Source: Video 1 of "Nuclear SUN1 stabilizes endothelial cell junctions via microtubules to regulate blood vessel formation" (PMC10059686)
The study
The authors reduce or remove SUN1, a protein of the complex linking the nucleus to the cytoskeleton, in cultured human endothelial cells, mice and zebrafish, and examine blood vessel sprouting and cell-cell junctions.

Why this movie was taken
It is the control for a live 3D sprouting assay. Human umbilical vein endothelial cells (HUVEC) were treated with non-targeting siRNA, so SUN1 is not depleted, then coated onto microcarrier beads and embedded in a fibrin gel, with normal human lung fibroblasts added to the well. Live imaging was done between days 4 and 6.5 of sprouting, at 37°C with a 20× objective. The view is a single greyscale panel; no fluorescent marker is stated for this movie. The large rounded object at the right edge is the bead. One image every 30 min for about 60 h; the clock in the top left corner gives hours. Scale bar 50 µm.

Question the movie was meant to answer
How do sprouts of control endothelial cells on a bead behave over about 60 h?

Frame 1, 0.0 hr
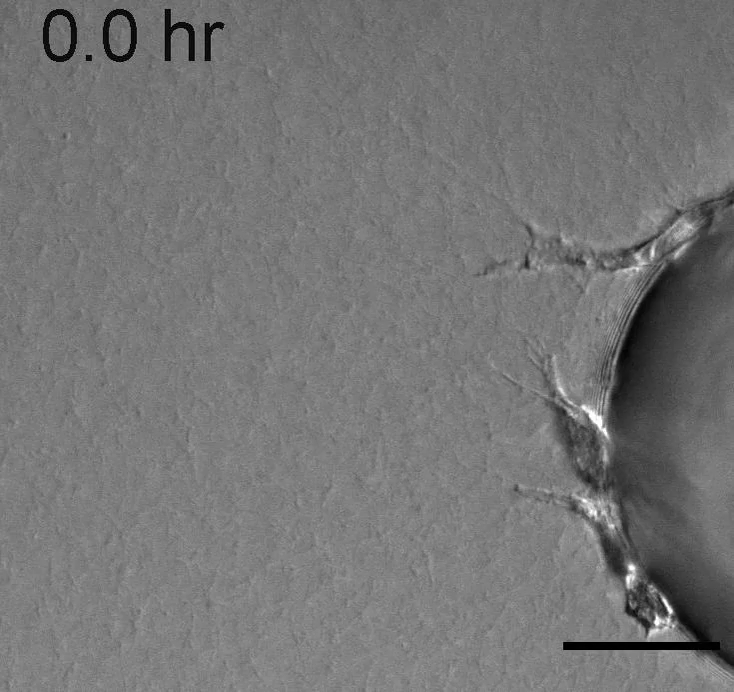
Endothelial cells from human umbilical vein coat a bead and are starting to invade the surrounding fibrin, a model of angiogenic sprouting. In this assay, fibroblasts, none evident in this field, supply growth factors and matrix proteins that support sprouting and lumen formation. From other work, VEGF-responsive tip cells extend actin-rich filopodia, grip fibrin through integrins and clear a path with proteases, while followers stay attached through VE-cadherin junctions. Advance therefore requires pulling forward without breaking cell-cell contact. SUN1, in the inner nuclear membrane, binds nesprins and so couples the nucleus to actin and microtubules. These cells retain SUN1, so they set the baseline for how sprouts extend, retract and hold together.

At the start of imaging, on day 4, sprouting is early and uneven. One sprout already reaches roughly 60 µm from the bead, with a thin stalk and a forked, tapering tip that suggests it is probing more than one direction. Below it, a spindle-shaped cell still hugs the bead but sends several fine processes into the gel, and its neighbour extends a single one of about 25 µm; both look like candidate tip cells. Another compact cell farther along the bead has no long protrusion. Transmitted-light contrast does not resolve junctions or nuclei here, and no lumen is evident.

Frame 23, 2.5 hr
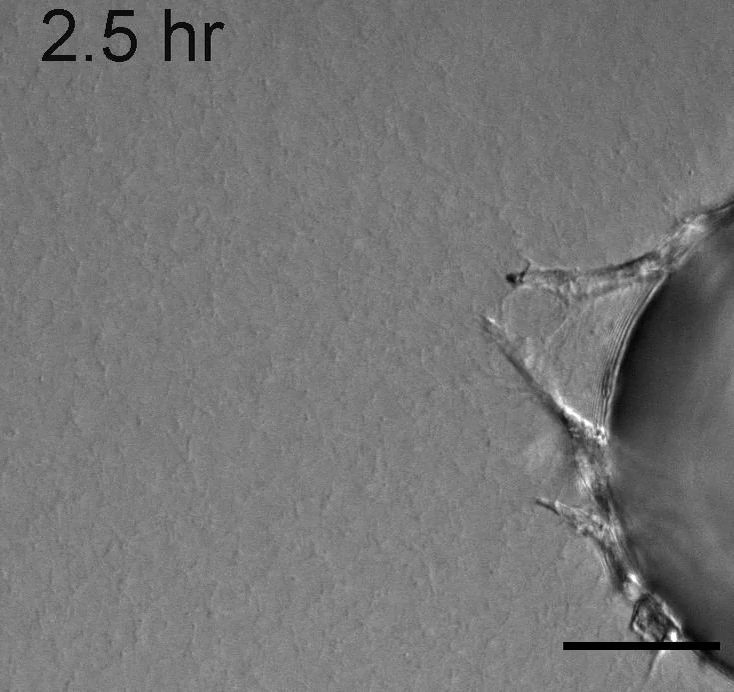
The endothelial cells are exploring and redistributing rather than simply advancing: one protrusion grows while others withdraw. The middle candidate tip cell drew in its several fine processes and briefly rounded up, then put out a single thick protrusion that gained about 15 µm between 1.0 and 1.5 hr and has since roughly held its length. Its body thinned as the protrusion thickened, suggesting that adhesion and actomyosin pull are shifting cytoplasm forward.

Meanwhile the upper sprout lost its tapered fork and retracted about 10 µm to a blunt, dark tip, mostly after 1.5 hr, probably as tip adhesions released. The lower neighbour's process also shortened slightly, while the compact cell began extending a thin process of its own.

Fine curved processes now span the gap between the upper sprout and the middle cell. They may be making the first contacts that precede sprout fusion, but transmitted light cannot show whether VE-cadherin junctions have formed.

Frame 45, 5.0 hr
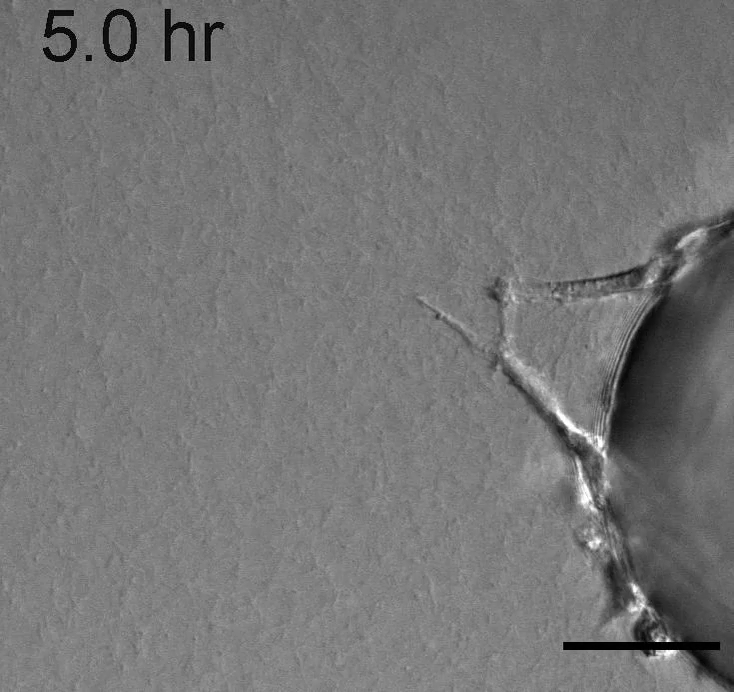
The middle endothelial cell is becoming the leading sprout while a lasting bridge forms to its upper neighbour. Its tip gained about 25 µm in two bursts: it fanned into several fine processes by 3.0 hr, paused, condensed to one by 4.0 hr and lunged again by about 13 µm by 4.5 hr. This suggests that actin-driven processes sample the fibrin and that the best-anchored one is kept and reinforced.

The fine curved processes between the sprouts kept changing position until 4.0 hr, then gave way to a single straighter strand of about 20 µm, joining the upper sprout's tip to the middle one's shaft. Its straightness suggests tension, and its persistence through 5.0 hr strengthens the case for early sprout fusion (anastomosis), though no junction or shared lumen is resolved. The fibrin above the upper sprout also closes in by 2-3 µm from both sides toward its tip, direct evidence that something there pulls on the matrix; sprout tips in collagen pull matrix inward from all directions in the same way (PMC4763258).

The upper sprout regained only about 5 µm. The lower neighbour withdrew its process into a rounded bump, and the compact cell lost its thin one, so those attempts at invasion have stalled, perhaps from weak adhesion or Notch-mediated suppression of tip behaviour.

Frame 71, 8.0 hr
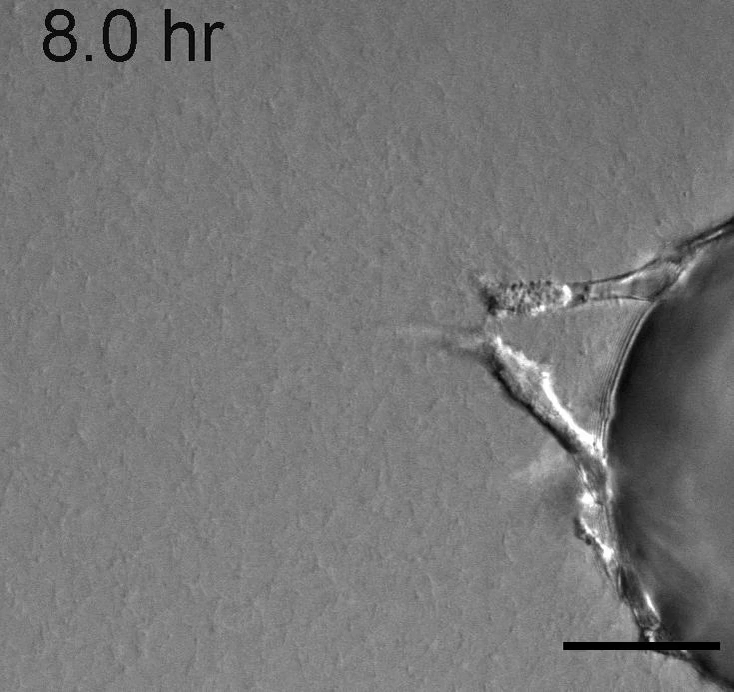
The middle endothelial cell is trading its thin leading process for a thicker sprout, then probing in a new direction. Its process collapsed back to the shaft between 5.5 and 6.0 hr, so the anchored process I inferred earlier was not stable. The shaft then broadened to roughly twice its width, probably as cytoplasm moved outward from the bead. From 6.5 hr the tip sent out fresh processes, and by 8.0 hr a faint, partly defocused one reaches about 35 µm, pointing more directly away from the bead.

The bridge shortened and thickened through 7.5 hr as the two tips drew together, but no continuous strand is clear at 8.0 hr. The contact may have released or left focus, which weakens the case for fusion.

The upper sprout's cell abruptly became granular and concentrated in its distal half, leaving a narrow stalk behind. Contraction with forward displacement of the cell body fits; vacuolation or early blebbing from stress is also possible.

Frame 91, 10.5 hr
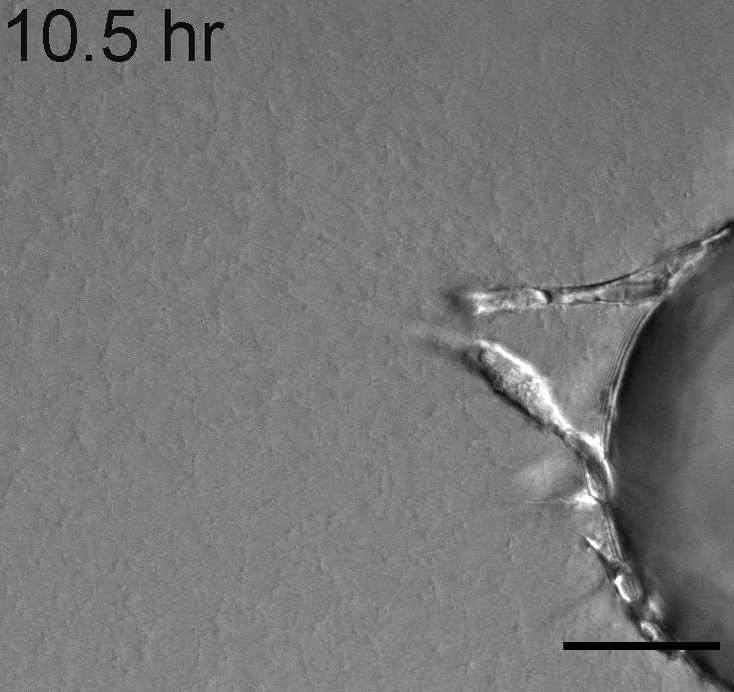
The two leading endothelial cells are moving their bodies outward while keeping thin attachments to the bead. The middle cell gathers into a spindle that advances roughly 5-8 µm and narrows behind, as expected if the front pulls on fibrin while actomyosin contracts the rear. Its faint leading process shortens to about 20 µm, so body advance is not matched by process growth. SUN1-nesprin coupling could help move the nucleus, but no nucleus is resolved.

The upper cell loses its granular texture gradually, smooths and elongates, and its blunt tip gains several micrometres by 10.5 hr. This reversibility argues against the lethal blebbing I considered earlier and fits transient contraction or vesicle activity.

A very fine link between the two tips seems to persist until about 10.0 hr, then is no longer visible, so contact may have outlasted 8.0 hr without maturing into fusion.

Nearer the bead, the lower neighbours resume probing with short spikes from 9.5 hr, and one has a hair-thin process of about 20 µm by 10.5 hr, so their stall was not permanent.

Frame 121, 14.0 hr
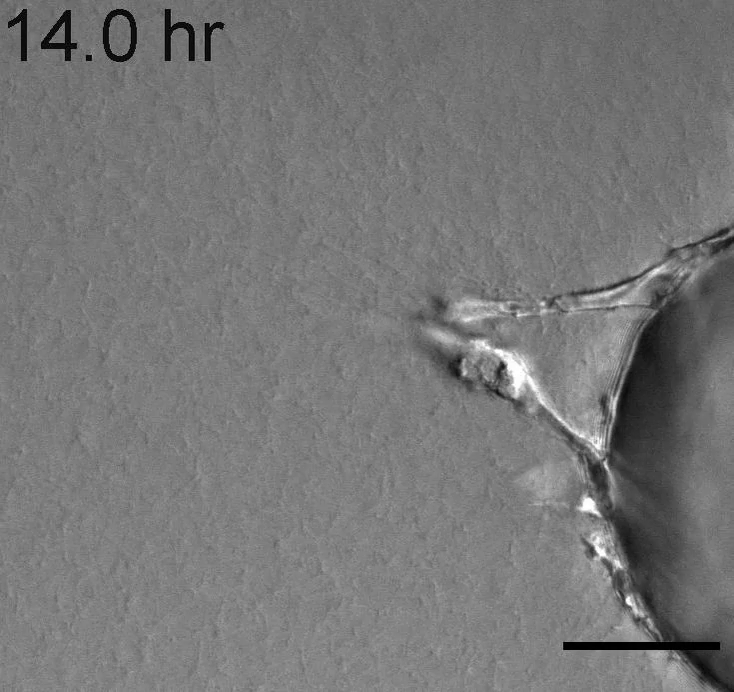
The middle endothelial cell is again moving its contents outward, after first rebuilding its leading process. That process lengthened to roughly 40 µm by about 11.5-12.5 hr, then faded and shortened as its base thickened by 14.0 hr. The cell body turned lumpy at its outer end from about 11.5 hr, and between 13.0 and 14.0 hr it bunched there, leaving a thin stalk back to the bead. This resembles the upper cell's earlier episode, so it probably reflects rear contraction driving cytoplasm forward; vacuoles or stress blebbing would look similar.

The upper sprout stretched thinner while its tip gained about 5 µm, and it now lies within a few micrometres of the middle cell's leading process. Renewed contact is possible, but overlap at different depths could look the same.

The lower neighbour mostly withdrew its hair-thin process and stayed a compact bump, so its renewed probing has not produced a sprout.

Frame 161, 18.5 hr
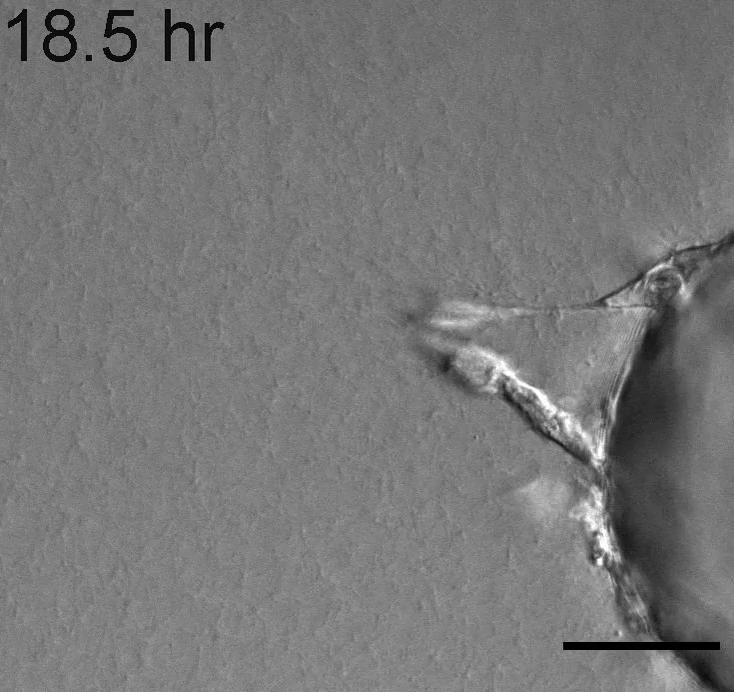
The middle endothelial cell most likely divides within the sprout, adding a cell without giving up its hold on the bead. Its lumpy body lengthened and smoothed into a full spindle by 17.0 hr, arguing against lethal blebbing. By 17.5 hr two rounded bodies lay side by side, tethered to the bead by a thin thread. Mitotic rounding followed by cytokinesis fits this speed and symmetry, though chromosomes are not resolved, and one cell rounding against another could look similar. By 18.0 hr the bodies have already respread end to end, and at 18.5 hr the outer one stays compact while the inner one elongates back along the thread to the bead. Division along the sprout axis would supply both a leader and a follower.

The upper sprout thins to a thread behind its tip. The rounded body at its base, faintly present from the start of this interval, becomes a sharply ringed sphere of about 14 µm by 18.5 hr. Cytoplasm may be draining back toward the bead; the rounded body could be a nucleus, a vacuole or a rounding cell. The tip holds position, so its distal anchorage seems to persist.

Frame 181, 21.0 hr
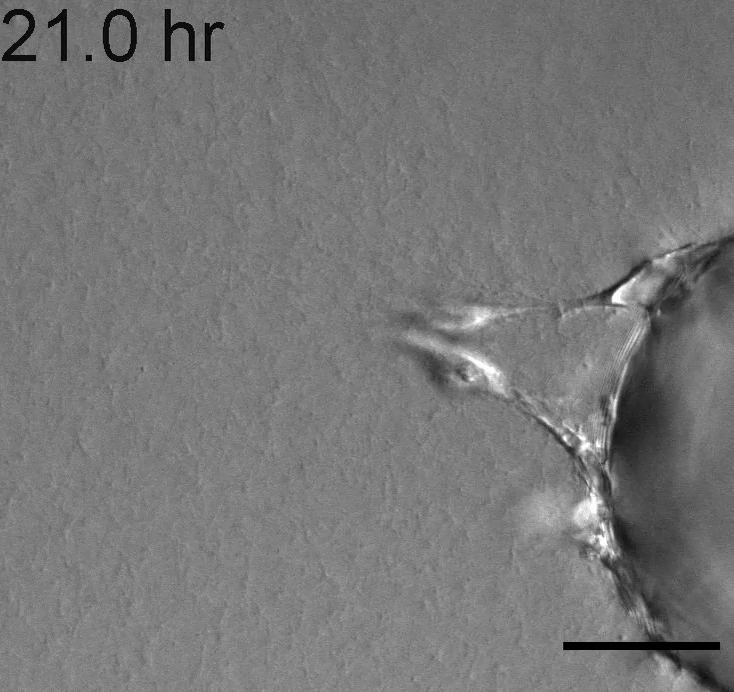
The two presumed daughter cells are taking different roles: the outer one leads while the inner one withdraws toward the bead. By 19.5 hr the outer cell had become a smooth spindle whose tip reached roughly 15-20 µm farther. The inner cell gathered at the stalk's base, and the link between them thinned until it was barely visible. A fine continuous stalk is clear again by 20.5 hr, so the cells probably never fully separated, or they soon re-established contact; brief loss of focus could also explain the gap. By 21.0 hr the leader has shortened slightly and shows a small round inclusion, perhaps a vacuole or nuclear detail.

Its tip now converges with the upper sprout's, giving fusion another opportunity, though no junction is resolved.

At the upper sprout's base, the rounded body darkened at 19.0 hr, then lost its sharp outline as the base filled into a smooth wedge by 20.5 hr. A rounded cell respreading fits, possibly after division, but two daughters are not distinguishable and a collapsing vacuole remains possible.

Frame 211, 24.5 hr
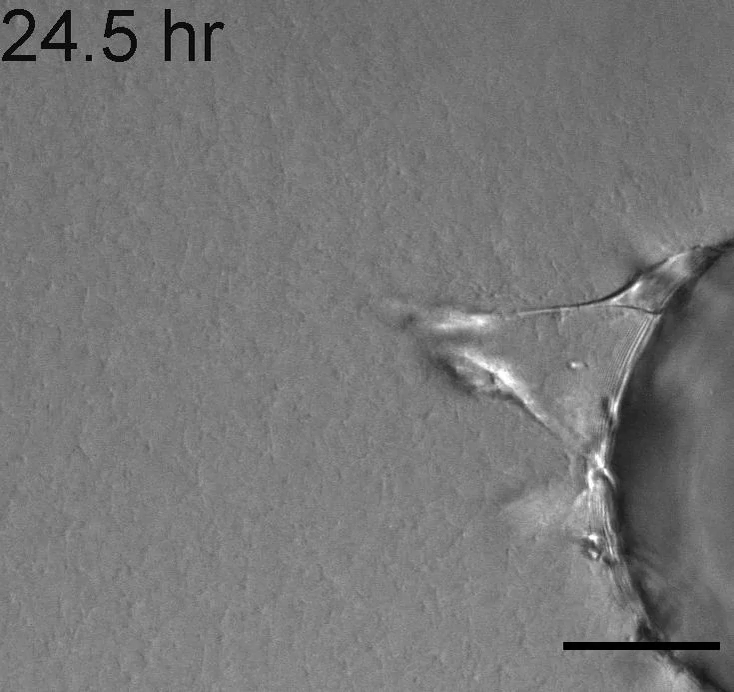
The inner presumed daughter leaves the sprout and rejoins the endothelial layer on the bead, so the division I inferred has not given the leader a lasting follower. Its granular body drew down the stalk and reached the bead by 22.0 hr. From 22.5 hr it probably became the smoother, elongated body there, which flattens along the surface by 24.5 hr. The leader stayed tethered by a thin strand, which thickened into a tapered tail by 24.5 hr. Its tip meanwhile drew back roughly 10 µm, as if rear attachment and contraction were outpacing front adhesion.

The upper sprout's tip held its ground and now sends a faint process a few micrometres farther, so the tips separate again and convergence at 21.0 hr did not lead to visible fusion. Behind it, the base cell stays spread as a wedge with sharp, concave edges joining a fine, straight thread, which suggests the sprout is under tension between its distal grip and the bead.

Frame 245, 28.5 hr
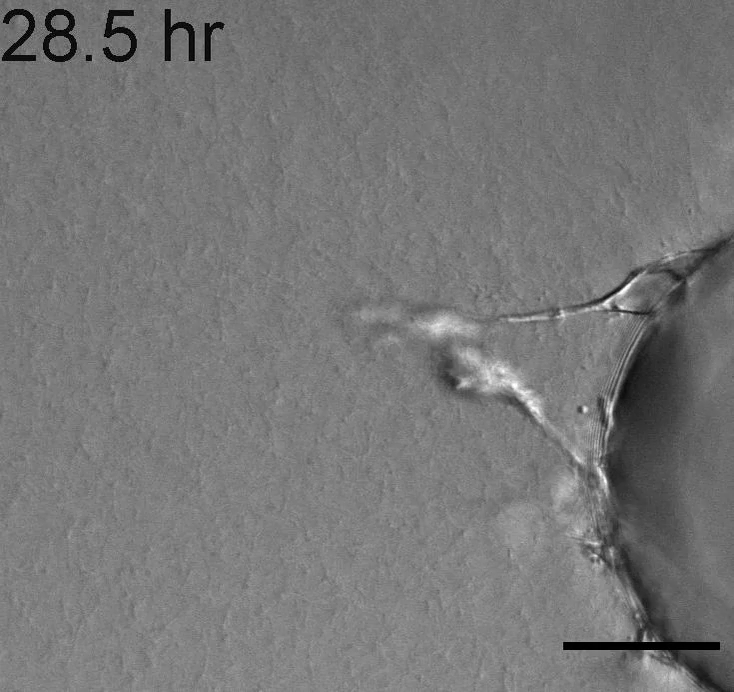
The two sprouts keep their footing on the bead but diverge: the upper one advances while the middle leader stalls. The upper tip extends a faint, partly defocused process about 10 µm farther, with its thin stalk intact, consistent with actin-driven protrusion on a held anchorage. The middle leader's tail tightens into a straight thread by 25.5-26.5 hr, suggesting tension, yet its front draws back about 5 µm and its body bunches into a rougher, more compact mass. Contraction without matching front adhesion probably continues. The tips stay close but show no clear fusion.

At the upper sprout's base, the wedge clears into a smooth area bounded by sharp edges by 28.5 hr. It could be an opening lumen, a large vacuole, a thinly spread cell, or just a gap between strands; without depth or junction markers, I cannot call it a lumen.

Near the lower neighbours, a blurred protrusion withdraws after 25.0 hr and rounded out-of-focus forms remain, so another attempt at invasion apparently fails.

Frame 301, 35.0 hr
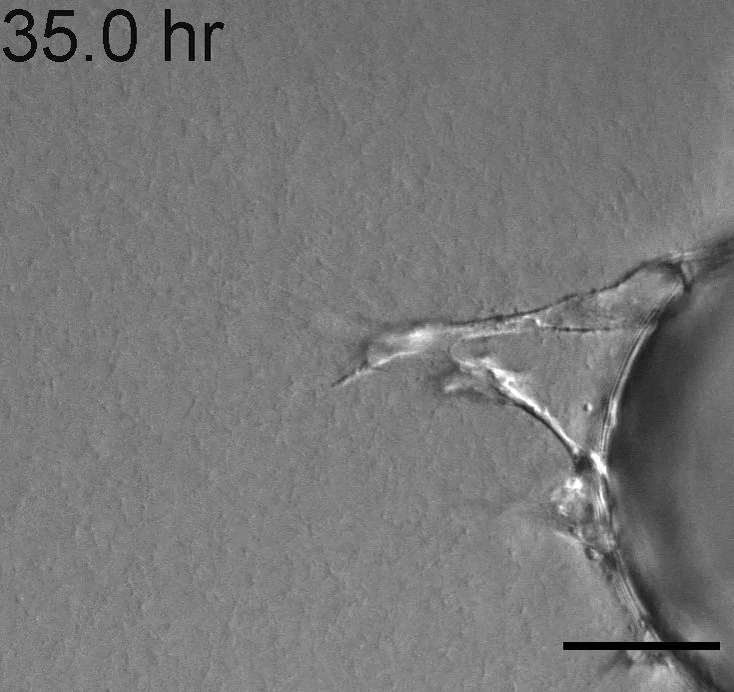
The upper sprout is gaining bulk from behind while its tip steers onto a new heading. From about 31.5 hr granular cytoplasm fills the outer part of the base and pushes along the stalk, so the wedge's narrow end lies about 20-25 µm farther out by 35.0 hr. A follower cell moving off the bead fits best; spreading of the existing base cell could look similar. The clear area behind a bright boundary shrinks or fills in after 33.0 hr, which weakens the case for a lasting lumen. The tip sends out a hooked process from 29.0 hr that lengthens toward the middle sprout's side to roughly 20 µm, while its earlier forward process fades.

The fibrin above the upper sprout, almost still since 14 hr, now moves steadily about 4 µm toward it, while the gel below hardly shifts. Renewed traction by the thickening, steering sprout fits; contraction by cells out of view is possible.

The middle leader makes little net advance, but its thread-like tail thickens and its blunt front opens into ruffled, forked processes, suggesting renewed front protrusion. By 35.0 hr a fine curved strand appears to link it to the upper stalk, another possible contact.

Below its base, a granular rounded cell becomes distinct and fine processes fan into the gel, so invasion there is being attempted again.

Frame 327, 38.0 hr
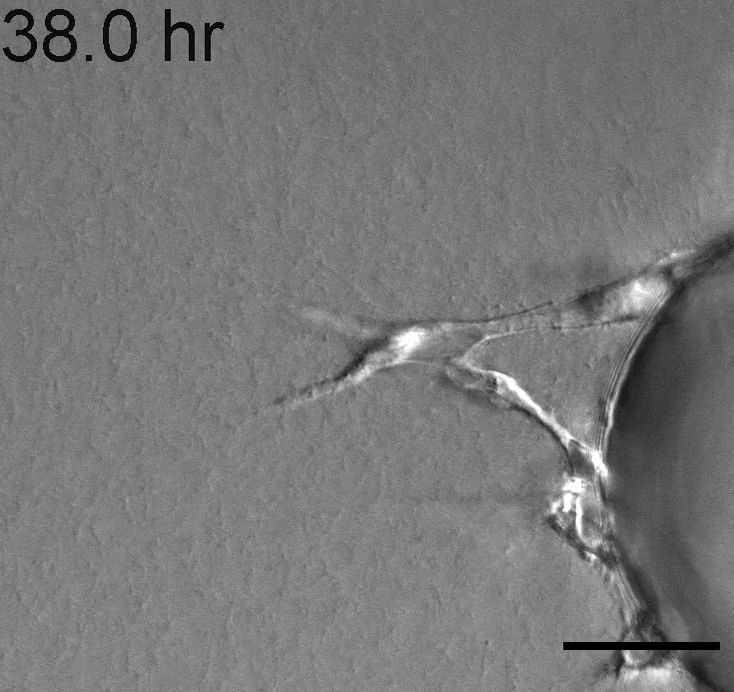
The two sprouts now appear to be joining rather than only touching, although the strand seen at 35.0 hr did not simply persist. At 35.5 hr a gap separates the middle leader's tip from the upper stalk; by 36.5-37.0 hr a continuous edge links them. The leader's forked front then collapses onto it, and by 38.0 hr a smooth, concave edge runs from its tip into the upper stalk, with a second edge reaching the upper tip cell. Contact, release and a second, broader contact would fit a connection that took hold only once more of both cells was engaged. This is the strongest case yet for anastomosis, and the curved border suggests shared tension, but overlapping cells could look similar, focus could hide a fine strand, and no junction or common lumen is resolved.

Ahead of the contact, the upper tip cell extends its hooked process about 25 µm, first as a faint extension by 36.5 hr and then as a thicker one by 37.5 hr, before the tip slips back by 5-10 µm. The forward process I described as fading persists, so the tip is branched. At the upper base, a bright body with a dark neighbour gathers from 36.5 hr, probably another follower entering.

The granular lower cell becomes compact and sharply folded, while a faint, defocused process reaches roughly 40 µm beyond it.

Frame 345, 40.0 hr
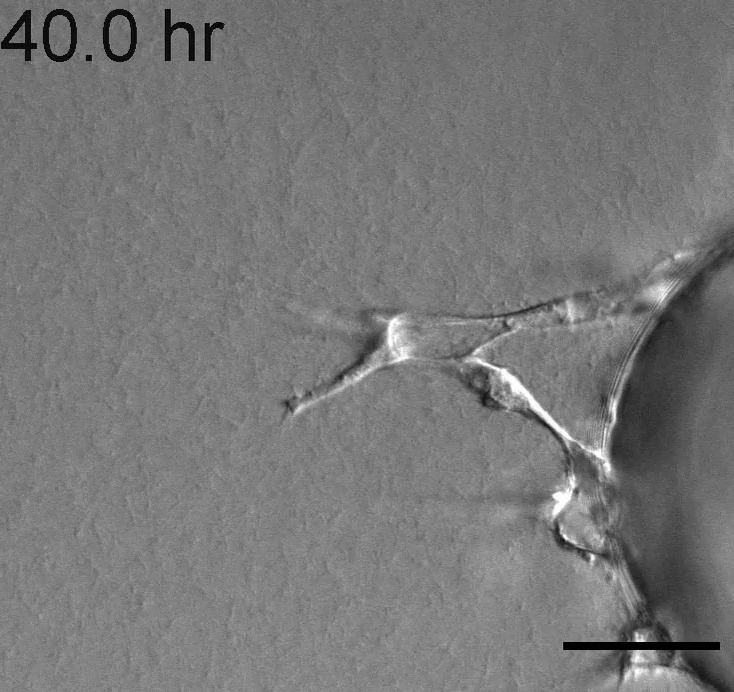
The join between the two sprouts appears to hold as a load-bearing connection while cell material redistributes on either side of it. The concave border from the middle leader into the upper stalk persists through 40.0 hr, about 3.5 h after it became continuous, strengthening the case for anastomosis. The leader's bead-side edge is drawn straight, suggesting tension, while its granular cytoplasm gathers into a bulge on the opposite side from 39.5 hr. Contraction fits, though blebbing could look similar.

At the upper base, the dark body disperses by 39.0 hr and granular material extends outward along the stalk, supporting follower entry. Farther out, the tip cell's compact body gives way to a sharp, curved boundary beside a smooth region; thin spreading or a vacuole is possible, but a shared lumen is not shown. Its hooked process stops advancing and ends in a small, ruffled tip.

The folded lower cell opens into a smooth, rounded area, more likely respreading or vacuolation than proven lumen formation. Its defocused process remains.

